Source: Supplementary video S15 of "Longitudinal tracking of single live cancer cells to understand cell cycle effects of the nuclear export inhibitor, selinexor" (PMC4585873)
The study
The authors film human HT1080 fibrosarcoma cells carrying the FUCCI cell cycle sensors and follow single cells after drug treatment. Selinexor binds exportin-1 (XPO1) and blocks export of proteins from the nucleus.

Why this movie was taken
It is an example of one cell that was in G1-phase (red) when 1 µM selinexor was added to a non-synchronized culture. The followed cell is in the center of the field; neighbors are also visible. Single panel, phase-contrast (grey) overlaid with red and green fluorescence. Red (mKO2-hCdt1) marks G1-phase; red plus green (yellow) marks early S-phase; green (mAG-hGeminin) marks later S-phase, G2-phase and mitosis, and is lost at anaphase. One frame every 10 min, 144 frames; the printed clock runs from 0 h to 23 h. That 0 h is the exact moment of drug addition is not stated. No scale bar is visible in the frames seen.

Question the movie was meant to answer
What happens to the central cell, in its FUCCI color, shape and behavior, during selinexor treatment, and when?

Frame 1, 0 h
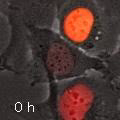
These HT1080 cells report their cell-cycle position through two opposing degradation systems. In G1, APC/C-Cdh1 destroys the geminin reporter while the Cdt1 reporter accumulates in the nucleus. Once S-phase begins, SCF-Skp2 targets Cdt1 and geminin builds up until APC/C removes it at anaphase. Exportin-1 normally carries proteins with nuclear export signals out to the cytoplasm. Selinexor blocks that traffic, and from other work it traps cargo such as p53, p21 and FOXO proteins in the nucleus. The experiment asks whether a cell treated in G1 can still commit to replication and divide, or whether it stalls or dies.

The central cell is in G1 and probably early in it: its nucleus holds only weak Cdt1 reporter and no obvious geminin. The many small dark spots in that nucleus are probably nucleoli excluding the reporter, and their number would fit a recent exit from mitosis. The cell is flat, attached and drawn out into tapered processes between its neighbors, with no rounding or blebbing. The lower neighbor has more Cdt1 and is probably further into G1. The upper neighbor combines strong Cdt1 with apparent geminin signal, which suggests it is entering S-phase. The culture is therefore unsynchronized, and no drug effect can be judged yet.

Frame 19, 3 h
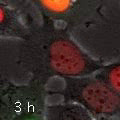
The central cell is moving deeper into G1, not into S-phase. Its Cdt1 reporter climbs steadily over about 3 h with no geminin appearing, so synthesis is outpacing the SCF-Skp2 destruction that would mark replication onset. The nucleus also broadens, and its reporter-free spots become fewer and more distinct. Both fit normal early-G1 growth and nucleolar fusion, supporting the earlier guess of a recent mitotic exit. Blocked export could add to the nuclear swelling, as it does in yeast, but this cell alone cannot separate the two. It stays spread and attached.

Below it, a geminin-positive neighbor rounds up around 1–2 h, then loses geminin as it splits into a doublet. APC/C activation and the start of cytokinesis therefore still work here, though this cell may have been committed before the drug acted. The upper neighbor keeps both reporters and little altered color, so its S-phase entry is slow or stalled.

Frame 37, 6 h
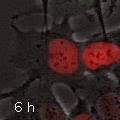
The central cell is still in G1, at least 6 h on by the clock. Its Cdt1 reporter keeps climbing gradually and no geminin appears, so APC/C-Cdh1 is probably still active and replication has not begun. Nuclear enlargement has levelled off, and the nucleolar spots hold nearly the same pattern, so the early-G1 remodeling seems largely finished. A G1 this long is not clearly abnormal, although trapped p53 and p21 could be prolonging it.

A neighbor with stronger Cdt1 migrates in beside it by about 5 h, its nucleus turning and becoming indented as it moves. Motility therefore persists under the drug, and this cell too remains geminin-negative. The double-positive upper neighbor still carries both reporters past 5 h, before leaving view, which strengthens the case for slow or stalled S-phase entry.

The doublet below flattens at the edge of view within about half an hour, as expected of daughters re-spreading after cytokinesis. Between about 4.5 and 6 h, two nuclei with weak Cdt1 and many nucleolar spots appear in that area; they are probably those daughters in early G1, though their flattening is only partly in view. The smooth, bright-rimmed patch that widens beside them is probably cell-free substrate.

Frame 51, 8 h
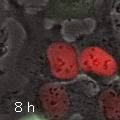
The central cell stays in G1 through 8 h. Its nucleus still carries the Cdt1 reporter, slightly stronger than at 6 h, with no geminin, so replication has still not begun. The nucleus changes outline only modestly as it presses against its neighbor, and its nucleoli cluster into somewhat fewer, larger spots, probably continued slow fusion. The cell shows no rounding or fragmentation. The adjacent, Cdt1-richer cell is also held in G1, its nucleus turning and flexing but staying geminin-negative. Trapped p53 and p21 restraining Cdk2 could explain both, though a normal long G1 remains possible.

The double-positive upper neighbor, probably the same cell as before, returns to the edge of view with both reporters at about 6–8 h. Its color has shifted, with Cdt1 roughly a quarter lower than at 5 h while geminin is unchanged. Cdt1 destruction is therefore under way but slow: an untreated HT1080 cell in the same study clears Cdt1 within about 2 h of showing geminin. This fits a delayed rather than fully stalled S-phase entry.

Below, two matched nuclei with weak Cdt1 and many nucleolar spots look like early-G1 cells. They are probably the daughters of the earlier mitosis, although I cannot trace every step.

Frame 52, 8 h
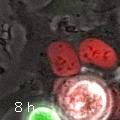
The central cell remains in G1 while the cells around it change quickly. Its nucleus keeps the Cdt1 reporter, shows no geminin and holds nearly the same nucleolar pattern, so replication has still not begun. The slight dimming is shared with the Cdt1-rich G1 neighbor and is too small to read as Cdt1 destruction.

Within 10 min, a large, refractile, granular round cell appears against the central cell's lower side, carrying Cdt1 signal but no clear geminin. Ordinary mitotic rounding is unlikely, since geminin should persist until anaphase. Arrival this fast makes a detached or dying cell that has drifted in more likely than the lower early-G1 cell losing adhesion. Faint, spotted nuclear signal at its margin suggests that the G1 nucleus still lies beneath it, which also favors drift.

Farther down, a strongly geminin-positive cell is rounded with a bright halo. It may be entering mitosis, in which case some cells still reach M-phase under the drug, but a detaching S/G2 cell would look the same.

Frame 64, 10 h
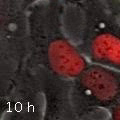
The central cell is still holding in G1 about 10 h into the record. Its Cdt1 reporter is about level and no geminin appears, so the cell shows no sign of starting replication. This is becoming a long G1 for a fast-cycling line, which makes a checkpoint hold by retained p53 and p21 more plausible, though still unproven. As the Cdt1-rich neighbor pulls away, the central nucleus tapers toward the shared junction, probably a mechanical response rather than injury, since the nucleolar pattern persists.

The round, refractile cell is gone within 10 min, exposing an intact, spread G1 nucleus where it had been, while a refractile rim lingers just below until about 9 h. That confirms drift and rules out collapse of the early-G1 cell. This lower cell, with a similar weak-Cdt1 cell briefly beside it, gains little Cdt1 over 2 h, so its reporter accumulates more slowly than the central cell's did early on.

Another Cdt1-positive cell migrates through above, so motility continues. The rounded geminin-positive cell drops to the edge of view within 10 min. The geminin-positive nucleus seen at that edge until about 10 h is flat rather than mitotic, and whether it is the same cell is unclear, so no mitotic outcome is seen.

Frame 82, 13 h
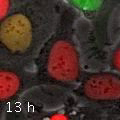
The central cell remains held in G1 at 13 h. Its nucleus keeps the Cdt1 reporter at about the same level, with no geminin, so Cdt1 synthesis and loss now look roughly balanced and replication has not begun. The length of this plateau strengthens the case for a G1 hold, probably through nuclear p53 and p21 restraining Cdk2. As neighboring cells shift, the tapered nucleus rounds into an upright dome with its nucleoli intact, which supports mechanical deformation over injury. The cell stays attached.

The block is not uniform. A cell with both reporters, the early-S state, moves in from about 12 h and changes little over the next hour, while a strongly geminin-positive S/G2 cell sits above. Either may have passed the G1 checkpoint before the drug took hold. A second Cdt1-strong, geminin-negative cell migrates in from below at about 10.5 h and stays near the central cell. On the opposite side, the earlier Cdt1-rich G1 neighbor presses close, its nucleus flexing, then moves away as a sheet of cytoplasm, probably from the geminin-positive cell, fills the gap. The lower early-G1 cell gains roughly a third more Cdt1 over the interval.

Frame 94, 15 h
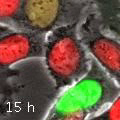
The central cell is still held in G1 at 15 h, but it is now changing how it grips the substrate. Its nucleus keeps the Cdt1 reporter, and no geminin appears, so replication has still not begun. The Cdt1 signal is about a quarter stronger than at 13 h, a rise shared by the G1 neighbors and so not specific to this cell. Neighbors on both sides and above shift in the same direction relative to it, so in this centered view the cell itself is probably migrating. Around 14 h a broad, thin lamella, probably its own, spreads on the side away from them. By 15 h the refractile margin has drawn in close to the nucleus, which looks mottled and has a footprint about 15% smaller, suggesting retraction and thickening. This could be ordinary motility or early loss of adhesion; there is no blebbing or fragmentation.

The double-positive cell retains both reporters about 3 h after it appeared, consistent with slow or stalled early S-phase. The lower G1 cell gains Cdt1, so its reporter is still accumulating. A strongly geminin-positive cell moves in beside the retracted edge, its nucleus elongated rather than rounded for mitosis.

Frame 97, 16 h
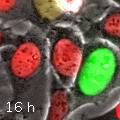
The central cell is still held in G1 at 16 h and is being squeezed between its neighbors rather than dying. Its nucleus keeps the Cdt1 reporter at a similar level and shows no geminin. Its nucleoli look distinct again in a smooth oval nucleus, which weakens my earlier suggestion of early loss of adhesion. The cell narrows to a teardrop with a steep, refractile margin, probably thickened by crowding. On its other side, a smooth, bright-rimmed gap that is probably cell-free substrate shrinks as the Cdt1-strong G1 neighbor that arrived at about 10.5 h moves in.

The geminin-positive cell slides up along the other side, its nucleus turning and rounding out. That nucleus stays large, flat and sharply bounded, so this is S/G2 migration rather than mitotic entry. The double-positive cell still holds both reporters.

A very refractile, Cdt1-positive body appears against it within about 10 min, probably a detached or dying cell drifting in. A weak-Cdt1 G1 cell also emerges below the central cell, while the earlier lower G1 cell migrates up and around the geminin-positive cell.

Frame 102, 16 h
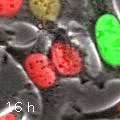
The central cell is still held in G1 and is losing contact with its neighbor as the crowding eases. As the geminin-positive cell slides away over about 50 min, the tail of the teardrop shortens and a lighter strip widens along the freed side. That strip is brighter than the cell's own cytoplasm, edged by phase halo and crossed by fine striations, so it is probably a gap opening over cell-free substrate and bridged by retraction fibers, not a new lamella. The cell therefore does not clearly regain spread area.

The central nucleus keeps its Cdt1 reporter without geminin. Its patchier look is probably overlying folded or thickened cytoplasm, since there is no fragmentation. The Cdt1-strong G1 neighbor moves in until the two nuclei nearly touch, its own becoming indented at the contact, again a sign of mechanical flexibility.

The departing cell's nucleus stays large and interphase-like, with no mitotic entry. The double-positive cell still holds both reporters, while the refractile body leaves within about 20–30 min, consistent with drifting debris or a detached cell.

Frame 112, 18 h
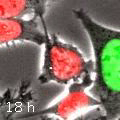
The central cell is still held in G1 with Cdt1 and no geminin at 18 h, but it is losing spread area and contact with its neighbors. Smooth, bright-rimmed areas of cell-free substrate open around it as the cells move apart.

The Cdt1-strong neighbor squeezes past at about 17 h, overlapping it, both nuclei narrowing at the contact, then leaves within roughly half an hour. The gap beside the geminin-positive cell lengthens and others open. Fine striations bridging the central cell's margin are probably retraction fibers, and it is left with a thin rim of cytoplasm, a slender process reaching up and a short junction toward another G1 cell, which entered from below at about 17 h. The nucleus goes from teardrop to compact and mottled without fragmenting; its footprint is roughly a fifth smaller than at 14 h, as expected if the cell thickens while it retracts. Contractile retraction, drug stress or simple migration could each explain this; small refractile bodies at its lower edge at 18 h could be ruffles or early blebs, but do not establish death.

The double-positive cell leaves view still carrying both reporters.

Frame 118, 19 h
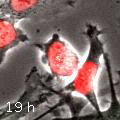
The central cell is now rounding up and blebbing while still in G1, so its contractile cortex is overpowering its adhesions. Its slender upper process is gone within about 10 min and its margin turns spiky, probably with retraction fibers. About half an hour later the body draws into a highly refractile oval. Several round blebs then bulge from its upper edge, and by 19 h most have gone, leaving one prominent knob. Such fast turnover suggests live actomyosin contraction, probably Rho/ROCK-driven, rather than passive swelling.

This is not mitotic rounding: the nucleus keeps its Cdt1 reporter, shows no geminin and stays whole, and the blebs carry no Cdt1 signal. Its bright granular texture is probably thickened cytoplasm above it. Early apoptosis is now a serious possibility after this long G1 hold, but bleb-based motility or reversible detachment could look the same.

The geminin-positive neighbor migrates out of view with a large interphase nucleus. The Cdt1-positive cell that entered from below at about 17 h slides up against the central cell, elongated and still adherent, so the rounding is not shared by all G1 cells.

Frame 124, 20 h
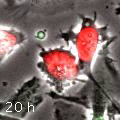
The central cell keeps blebbing through 20 h without breaking up, so its cortex is still contracting and repairing rather than being dismantled. Single round blebs bulge and vanish within 10–20 min, first low on one flank, then as a cluster along the upper edge, then below. Between bouts the margin carries fine spikes, probably filopodia or retraction fibers. The cell is also no longer the refractile oval of 19 h: it flattens somewhat into an angular, pointed shape, which suggests partial re-adhesion and weakens the case for apoptosis then under way, though a slow death remains possible. Its nucleus still shows Cdt1 without geminin and stays whole, so the G1 hold continues.

The adjacent Cdt1-positive cell slides up past it, dragging a long tail, its nucleus stretching and then rounding as its spiky front advances. Migration thus persists in G1. Small round geminin-bright bodies drift by, probably fragments of dead S/G2 cells or fluorescent debris; a rounded granular cell appears only briefly.

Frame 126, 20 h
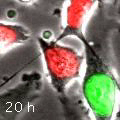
The central cell has stopped blebbing and spread again within about 20 min, so its rounding was reversible rather than the start of apoptotic breakup. Blebs and spikes still crowd its margin at first. Ten minutes later the body is a tilted, still refractile oval, and then it flattens into a spindle with smooth sides and tapered processes above and below. Adhesion and actin-driven protrusion have probably regained the upper hand over cortical contraction. The nucleus keeps its Cdt1 reporter without geminin and looks whole, with finer speckling as the thick overlying cytoplasm thins. The G1 hold therefore outlasts the blebbing episode; a later death is not excluded.

The Cdt1-positive neighbor keeps migrating upward, and its rear now forks, one strand reaching the central cell and the other remaining as its long tail. A strongly geminin-positive cell advances from below behind a broad cytoplasmic front, its large nucleus becoming pear-shaped but sharply bounded, as in S/G2 interphase rather than mitosis.

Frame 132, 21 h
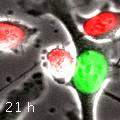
The central cell's recovery was brief: over about an hour it loses its spread shape and rounds and blebs again, still in G1. Small blebs and spikes return along its margin within 10 min. Its processes then shorten as it becomes angular, and in the last 20 min it contracts into a highly refractile, round body with a row of small blebs on one flank and a larger bulge below. Repeated swings between spreading and rounding suggest unstable adhesion against recurrent actomyosin contraction. This is probably stress under the drug, but apoptosis is again a serious possibility. The Cdt1 reporter persists without geminin, arguing against mitotic rounding. The nuclear area looks smaller, but bright phase halo hides part of it, so condensation is unproven.

Neighbors stay adherent. The geminin-positive cell slides alongside with a large interphase nucleus, while the Cdt1-positive migrant loses its long tail, turns away and flattens, revealing distinct nucleoli.

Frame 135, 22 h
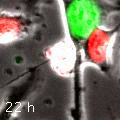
The central cell rounds further and stays rounded over about 30 min, so contraction and loss of adhesion now clearly outweigh spreading. Its row of flank blebs and lower bulge are gone within about 10 min, while the body becomes so refractile that it hides most of the nucleus. By 22 h only a small, ruffled bleb protrudes from one flank. That bleb and the cell margin carry a faint Cdt1 tint, whereas the blebs of the previous interval showed none. This could mean reporter leaking from a failing nucleus, an early sign of death, but the nucleus may simply lie close to the edge of the rounded body, and phase brightness prevents a firm reading. For the same reason the fading nuclear signal should not be taken as Cdt1 destruction or S-phase entry; no geminin is evident. Apoptosis looks more likely than before, although the earlier recovery means reversal is still possible.

The geminin-positive neighbor slides up past it, its nucleus narrowing between cells and then widening again as a long tail trails behind. The Cdt1-positive migrant turns and passes it the other way, so both remain motile and in interphase.

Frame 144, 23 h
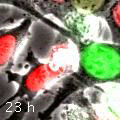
The central cell fails to recover and now shrinks: it stays rounded and refractile through 23 h, already longer than its previous detachment, so death after a prolonged G1 hold is the likeliest outcome. At about 23 h its bright body loses nearly half its footprint within 10 min and remains small in the following frames, as expected of apoptotic shrinkage, although a change in phase halo could add to it. Blebs and ruffles keep reappearing and now carry Cdt1 signal. One such bleb bulges from the lower flank early in the interval, and another returns there at about 23 h, before the migrant's nucleus reaches that side. By the end a knobbly, Cdt1-positive fringe also rims the upper edge. The reporter is therefore probably leaking from, or fragmenting with, the central cell's own nucleus, though a compact nucleus pushed to the margin would look similar. Phase brightness still hides the nucleus, so completed apoptosis is unproven. No geminin is evident, so nothing shows it reached S-phase or mitosis.

The Cdt1-positive migrant squeezes around and partly overlaps it, its nucleus reshaping, while the geminin-positive neighbor keeps a large interphase nucleus. Granular, rounded bodies appear nearby, one with geminin signal within the last 10 min, probably dying cells or debris that drifted in. Responses thus differ between cells.

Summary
FUCCI reads two opposing degradation systems. APC/C-Cdh1 removes geminin in G1, and SCF-Skp2 removes Cdt1 once replication begins. Selinexor blocks XPO1; from other work, this traps p53, p21 and other growth-restraining cargo in the nucleus, a possible cause of the hold seen here. The dependence is not settled: in liposarcoma lines selinexor arrested cells in G1 and killed them independently of p53 and RB [PMC4941336].

The central cell begins flat, with weak nuclear Cdt1 reporter and many small nucleolar spots, suggesting early G1. Cdt1 about doubles and the nucleus enlarges over 0–3 h. Cdt1 then rises slowly to 8 h and changes little through 13 h, always without geminin; a further rise by 16 h is largely shared with neighbors. The cell is deformed by crowding at 13–16 h, and it loses contacts and spread area by 18 h as gaps open around it. It rounds and blebs at about 19 h, re-spreads briefly late in hour 20, blebs again by 21 h, and is rounded and highly refractile from about 22 h. Near 23 h its bright body shrinks by nearly half, with Cdt1-positive blebs. Neighbors differ: G1 and geminin-positive cells stay motile, one cell completes mitosis at about 2 h, early-S cells keep both reporters for hours, and some rounded, granular bodies are probably dying cells.

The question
The central cell stays Cdt1-positive and geminin-negative wherever its nucleus is readable, so it shows no S-phase entry or mitosis over more than 21 h (frames at 0, 8, 16 and 20 h). An untreated HT1080 cell in the same study shows geminin about 6 h after mitosis, so this G1 is abnormally long. It remains adherent until about 18 h, then swings between blebbing and spreading (19–21 h) and ends rounded, blebbing and shrunken (22–23 h). Death from prolonged G1 is the likeliest outcome, and the study's own caption scores it so. The pixels alone do not prove it, because phase brightness hides the nucleus. One cell also cannot show the usual fate: another G1 cell treated with selinexor in this study stays in G1 for well over 40 h and is scored as arrested without dying.

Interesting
First, the central cell blebs, re-spreads and blebs again before its final rounding. The reversible blebs carry no Cdt1, while those from about 22 h do, so loss of nuclear containment may mark commitment to death. I am confident of the reversal, less so of its meaning. A live caspase-3 reporter with annexin V, a nuclear-envelope marker, plus ROCK and caspase inhibitors, would separate contractility from death.

Second, early-S cells lose Cdt1 slowly. One seen at 0–10 h falls by more than half only after about 5 h; another holds both reporters nearly unchanged from 12 to 17 h. An untreated cell clears Cdt1 about 2 h after geminin appears. Another selinexor-treated early-S cell in the study nevertheless clears it in about 5 h, so this is delay rather than a fixed stall. Confidence is moderate, since cells leave view and blocked export might alter reporter turnover. EdU pulses and Cdt1 half-life measurements, with and without drug, would test this.

Third, many small nucleolar spots merge into fewer, larger ones between 0 and 8 h. This is probably normal G1 fusion, though blocked ribosome-subunit export could contribute. The change is clear; the cause is uncertain. Fluorescent fibrillarin or NPM1 in age-matched treated and vehicle cells, with an XPO1-C528S resistant line, would distinguish them.

